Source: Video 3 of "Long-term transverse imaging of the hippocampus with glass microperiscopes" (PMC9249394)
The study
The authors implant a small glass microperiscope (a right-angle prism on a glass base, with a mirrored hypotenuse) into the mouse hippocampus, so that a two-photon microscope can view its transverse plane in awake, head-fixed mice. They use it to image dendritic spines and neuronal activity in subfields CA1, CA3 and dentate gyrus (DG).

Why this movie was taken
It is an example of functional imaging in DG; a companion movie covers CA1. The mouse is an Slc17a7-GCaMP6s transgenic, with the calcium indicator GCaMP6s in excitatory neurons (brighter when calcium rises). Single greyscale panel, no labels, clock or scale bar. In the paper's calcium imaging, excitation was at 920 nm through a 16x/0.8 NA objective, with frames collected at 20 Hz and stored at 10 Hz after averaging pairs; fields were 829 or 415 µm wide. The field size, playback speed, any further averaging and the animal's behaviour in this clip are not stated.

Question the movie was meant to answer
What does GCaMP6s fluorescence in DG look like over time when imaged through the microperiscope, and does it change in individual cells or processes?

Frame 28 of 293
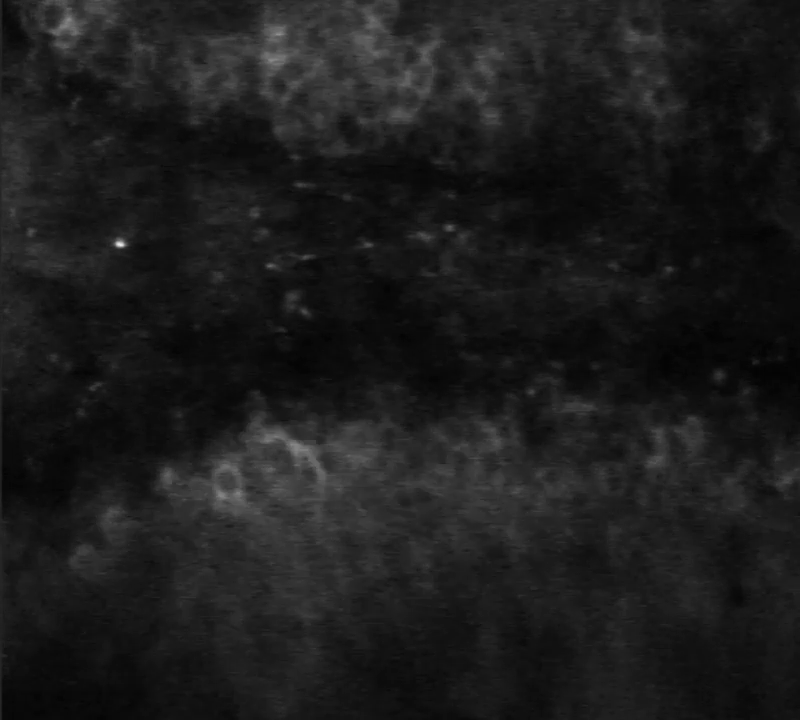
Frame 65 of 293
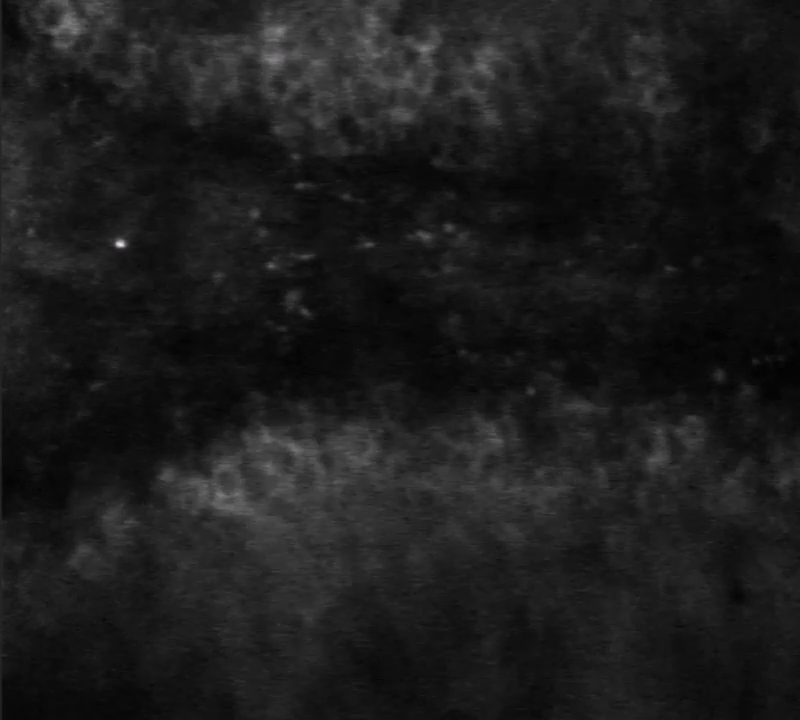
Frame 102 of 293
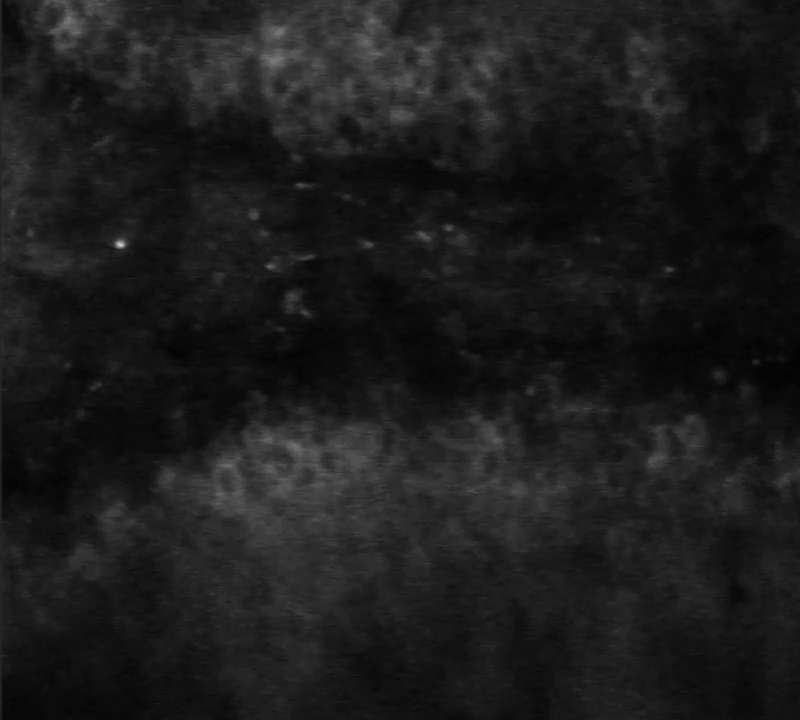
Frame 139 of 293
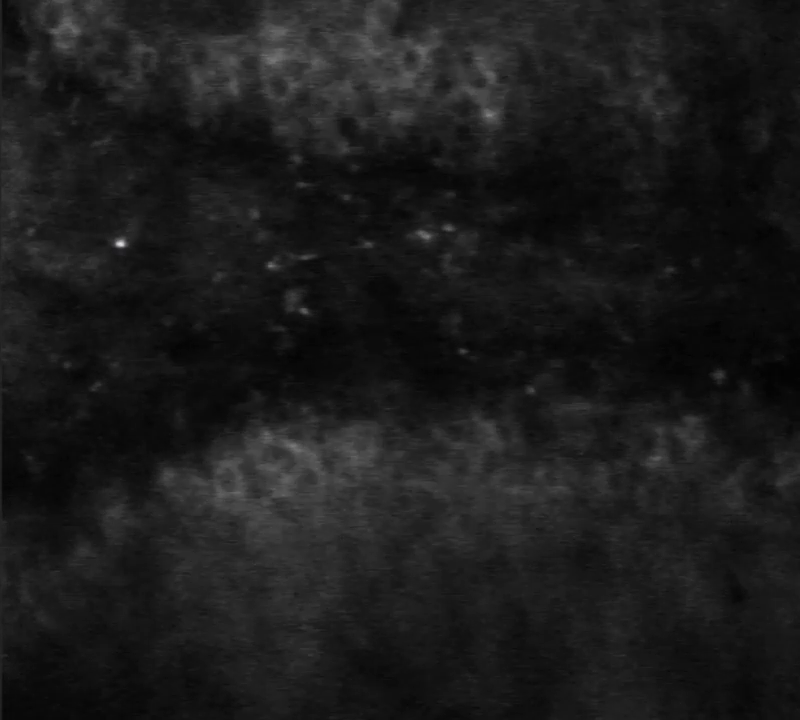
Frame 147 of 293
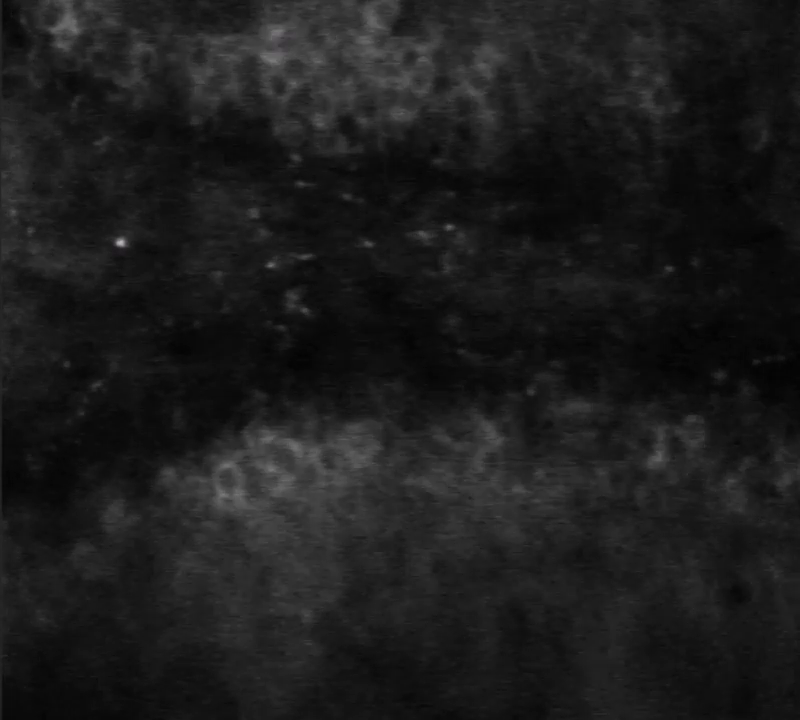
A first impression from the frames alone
The strongest soma-plus-dendrite bursts come mostly from cells at the hilar edge of the layer. Seen: the cells bright around frames 32, 61/213 and 284, all with a lit dendrite, sit at the hilar border of their blade, as do the briefer responders at frames 108, 184 and 217. Established: adult-born granule cells settle in the inner part of the layer near the hilus and are more excitable while immature. Inference: the most visible bursters could be enriched for young cells. Exceptions are the deep site (127, 142, 242), the end-cluster cell at 56 and the elongated cell at 157 and 190. The main alternative is optical: an edge cell stands against dark hilus with less neuropil haze, so the same burst looks clearer.

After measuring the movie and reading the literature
No clear hilar-edge excess of bursting cells
In one short movie of the mouse dentate gyrus, 8 of 19 active cells lay near the hilar edge of the granule cell layer, against 26 of 89 visible cells, which is no clear excess; the age of the cells was never tested.

The first reader proposed that the strongest soma-plus-dendrite bursts come mostly from granule cells at the hilar edge, and that these might be young neurons. Two limits come first. Nothing in the movie dates a cell, so age cannot be tested. And one measurement leans the reader's way: of the cells with a process that I could see lit, 5 of 8 lay within 30 px of the hilar border, against 26 of 89 visible nuclei (p=0.052, chosen by eye). Without the frame 206 cell, which sits outside the layer, it is 4 of 7 (p=0.12).

The bursts are real: isolated somata brighten while the hilus image stays stable. Three focus shifts were excluded.

As a general statement about strong bursts, the edge claim does not hold. Only 2 of the 6 strongest cells lie within 30 px. The largest, frame 56, is about 73 px in, and the repeatedly bursting 61/213 cell is mid-layer at about 55 px. Over all active cells it is 8 of 19 (p=0.16), with median depth 45 px against 48 px for nuclei (p=0.50). The excess disappears when the border is moved 8 px, and event counts do not vary with depth (rho=0.02). In the lower blade 4 of 7 active cells are near the edge, against 15 of 35 nuclei. The sample would usually reveal a threefold enrichment (power 0.82) but not a twofold one (0.53). The one other DG clip, at the end of Video 1, gave no bias: 9 active peaks against 54 nuclei, p=0.96.

Two measured effects favour seeing the edge. A weak transient pasted onto each nucleus was found in 80% of trials at the edge but 15-26% beyond 60 px. A strong one was found everywhere, so this cannot explain strong bursts. In the upper blade, visible process length tracks the space left above the soma (rho=0.84), so deep cells cannot show a long dendrite. The lower blade is not cut this way, and there the weak trend (rho=-0.25, n=7) is uninformative. That these effects shaped the reader's impression is inference; chance among few cells is enough for the rest.

The source figures I opened show bright cells at several depths of the layer; in the passages read the text does not analyse this. The nearest paper, PMC7843370, found active granule cells mainly near the molecular layer, none doublecortin-positive. What remains is a small, underpowered null from one short clip, so I score it low.

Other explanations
1. A real but weak (2-fold or less) edge bias of unknown cause, perhaps only in cells with a lit process (about 18%). For: 5 of 8 with a process, 8 of 19 overall, 4 of 7 in the lower blade against 15 of 35 nuclei. Against: 2 of 6 strongest; all-cell excess vanishes with an 8 px border shift; the subset was chosen by eye.
2. Young adult-born cells enriched among edge bursters (about 6%, as a subset of such a bias). For: adult-born cells reported as high-firing (PMC9630129). Against: no age marker; fosGFP-active granule cells lie mainly near the molecular layer and none was DCX-positive (PMC7843370).
3. Focus or motion creates the bursts (about 1%). Against: stable hilus correlation and isolated cells. Frame 284 lies between two z-shifts, but its hilus correlation is 0.93 and its trace did not rise in the earlier shift at 174-178.

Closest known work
Nearest opened: PMC7843370. Radial position of fosGFP-positive granule cells; active cells preferentially near the molecular layer, none DCX-positive. Same question, opposite direction; fixed fosGFP rather than calcium. Nothing new is left beyond a small, underpowered null in one calcium clip.
PMC9630129 (opened): adult-born granule cells are high-firing; no layer-depth test in the passages read.
PMC5077296 (opened): 163 of 190 granule-layer recordings silent; identified active cells, where morphology could be assessed, were mature; rats.
PMC11289285 (opened): cites immature cells as excitable; images mature cells.
PMC12387755 (opened): semilunar granule cells, in or close to the inner molecular layer, were about a third of cells labelled in a maze task.
PMC4962695 (Danielson 2016): tried, not available.

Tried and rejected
Event detection without focus control was dominated by z-shifts, so a hilus-only focus index was used. Border shifts never gave a clear excess. ROI pairs 56/166 and 28/159 were merged as probably the same cells. My first idea that visibility explains all of the impression was rejected for strong events: the pasted transient at dF 26 was found at every depth. Truncation was rejected as an explanation for the lower blade, where extent vs depth is rho=-0.25, p=0.59, n=7. Extent vs depth over 18 cells is -0.34, p=0.16. Limits: hand-drawn border; soma centres placed by eye; the nucleus baseline counts only cells with a visible dark centre; the outer upper blade is partly cut by the frame; multiple subsets tested without correction.

